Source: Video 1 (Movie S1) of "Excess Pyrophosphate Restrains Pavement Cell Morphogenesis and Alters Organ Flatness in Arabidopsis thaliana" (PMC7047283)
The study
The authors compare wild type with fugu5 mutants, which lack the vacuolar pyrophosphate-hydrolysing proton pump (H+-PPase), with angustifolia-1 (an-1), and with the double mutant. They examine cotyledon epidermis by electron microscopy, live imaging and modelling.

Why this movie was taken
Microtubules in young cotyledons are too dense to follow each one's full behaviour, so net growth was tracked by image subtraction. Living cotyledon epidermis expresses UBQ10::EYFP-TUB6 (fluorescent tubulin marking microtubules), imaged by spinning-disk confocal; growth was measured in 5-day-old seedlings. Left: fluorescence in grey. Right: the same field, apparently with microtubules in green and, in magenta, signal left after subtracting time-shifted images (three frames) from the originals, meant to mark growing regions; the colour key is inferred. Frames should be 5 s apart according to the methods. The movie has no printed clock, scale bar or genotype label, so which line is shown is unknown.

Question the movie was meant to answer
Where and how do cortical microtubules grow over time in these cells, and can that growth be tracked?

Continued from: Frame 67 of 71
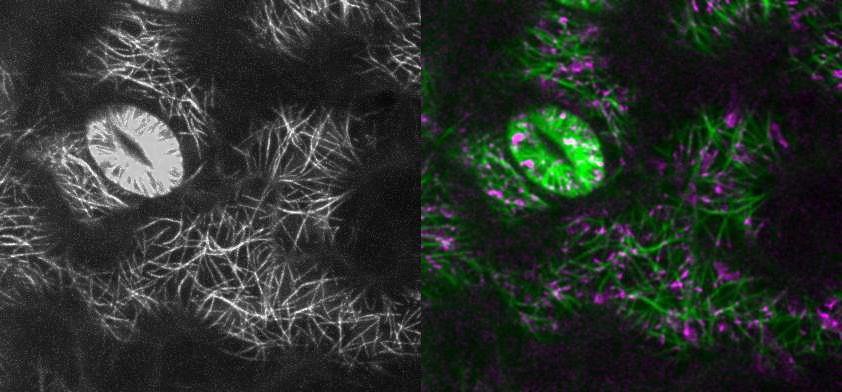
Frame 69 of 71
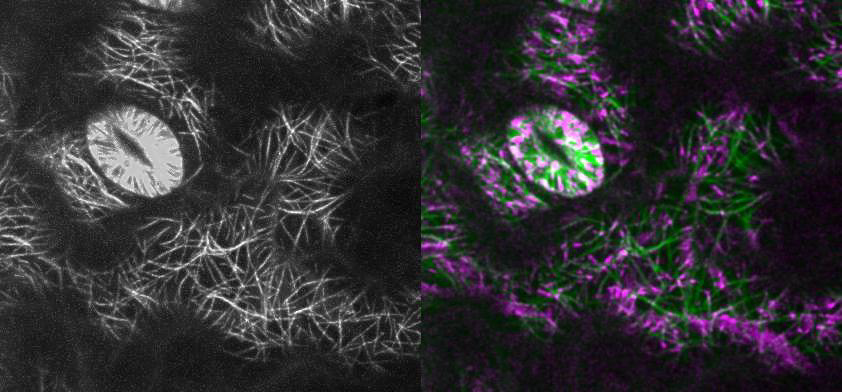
The pavement cells and guard cells undergo another small tissue or focus displacement over these 10 s, rather than a shared burst of microtubule assembly. Subtraction signal climbs steadily in both cell types, spreading from spots to whole microtubules and to most of the guard cells' radial bundles, while every array keeps its layout. The tubulin image dims and softens slightly and shifts sideways by much less than a filament's width. Organelles are no longer needed to explain the earlier guard-cell marks; they may have been the start of this shift.

The rise is uneven. A broad band forms within 5 s along the lower array's margin facing away from the stoma, then thickens and lengthens beyond the guard-cell pair, with a similar band farther along the epidermis. Because marks show what will be gained over the next three frames, the current tubulin image cannot yet show a counterpart, but the band's width and speed do not suit tip growth. A slight tilt could bring sloping cell margins into focus, or peripheral cytoplasm carrying free tubulin could be moving there; both may contribute. Dozens of marked ends still advance along their tracks, so plus-end assembly continues under the disturbance.

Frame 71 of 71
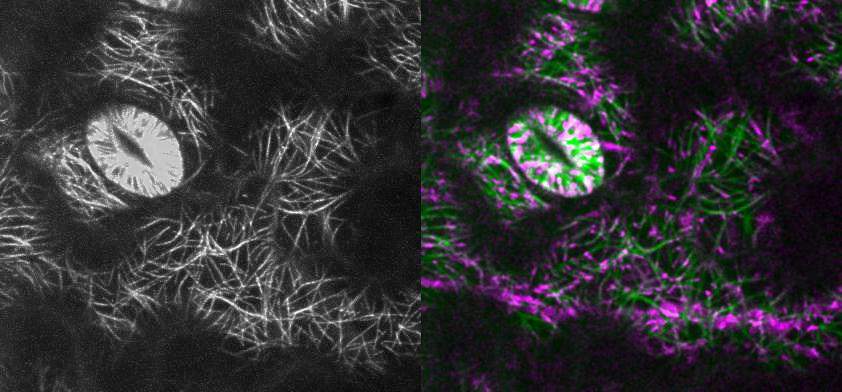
The pavement cells shift cytoplasm along the lower array's far margin while their microtubules keep the same layout. Within 5 s the band's outward-slanting stretch fades as signal gathers along a straighter line, which by 10 s has broken into dense clumps; the similar band farther along the epidermis narrows and sharpens. In the final tubulin image, a diffuse brightening lies along part of this margin without a new bundle. This change of course favours moving tubulin-containing cytoplasm over a simple tilt, although the guard cells stay strongly marked, so the recent small displacement probably still contributes. A blunt patch also appears beside the guard-cell pair and thins into a streak, too quickly for one growing tip.

Signal meanwhile falls to short segments across much of the splayed array, and dozens of marked ends across the tissue continue their slow advance. One long segment appears in the splayed array along existing microtubules in the last step, more likely displacement or cytoplasm than growth.

Overall, the movie supports stable arrays renewed by steady plus-end growth. A single subtraction image does not separate assembly from motion, but following its spots over several frames does.

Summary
Pavement cells keep their cortical microtubule layout while replacing its members. In plants generally, this comes from plus-end growth balanced by shrinkage and new nucleation, often on existing microtubules; the array then guides cellulose synthase and so influences wall yielding. Over about 350 s (5 s per frame), orientation changed little in the parallel array beside the stoma and moderately in the splayed and lower ones, while the filament pattern lost about half its resemblance to itself within roughly two minutes and most of it by the end. Several hundred marked ends advanced steadily along their tracks, typically for about 50 s, at about a sixth of the guard-cell pair's length per minute (3 to 4 µm per minute if the pair is about 20 µm long). Between the stoma and the splayed array, one microtubule visibly grew, met another, paused and shrank.

Other events overlay this growth. Signal jumped across pavement and guard cells together near 75 and 120 s, rose again by about 265 s, and climbed near 340 s, as the tubulin image dimmed and softened slightly or recovered, so small focus shifts are the likely cause. Diffuse masses and bands came and went too quickly for tip growth and appeared in the tubulin image as haze between filaments, including at 25–60 s, 150–220 s, 285–305 s and 340–350 s. Streaming cytoplasm carrying free tubulin is my best explanation; in other plant cells cytosol streams at about 1 µm per second (PMC4591342), far faster than these tips.

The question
The movie largely answers the question. Where: growth sites are dispersed through the pavement arrays, at microtubule ends and along existing filaments, and tips run in opposing directions. How: asynchronous plus-end assembly at a steady pace, which did not change during the whole-tissue surges. Trackable: yes, by following compact spots over several frames. Each mark shows signal gained over the following three frames, so total subtraction signal in one image would overstate growth, especially in frames 16, 25–27, 54 and 69 (focus) and 35, 60 and 71 (cytoplasm). Shrinkage is not marked. Without a genotype label or scale bar, the movie cannot compare lines or give a firm speed.

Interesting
1. Cytoplasm may revisit preferred subcortical regions and drift sideways. Diffuse signal returned near the lower array's far end (about 0–20, 165, 220 and 330 s) and the splayed array's outer margin, and haze below the stoma moved away from it by over a quarter of the guard-cell pair's length in 40 s (about 135–175 s). I am fairly confident of cytoplasm, less so of fixed routes. Imaging tubulin with an actin marker and a free cytosolic fluorophore, then inhibiting actin or myosin, would test this.

2. The layout outlasts its filaments. Tips were seen growing beside or along existing microtubules, which could preserve direction; branching nucleation may add to this but was not resolved. Tracking EB1 plus ends with a γ-tubulin complex marker, and comparing katanin mutants, would help.

3. The isolated microtubule stopped at a crossing filament near 240 s, paused and was gone by about 285 s. Encounters cause most catastrophes in other cotyledon and leaf epidermis (PMC4715342), but one case here is only an example. Counting catastrophes at crossings in the parallel and splayed arrays, in each genotype, would show whether array order sets microtubule lifetime.

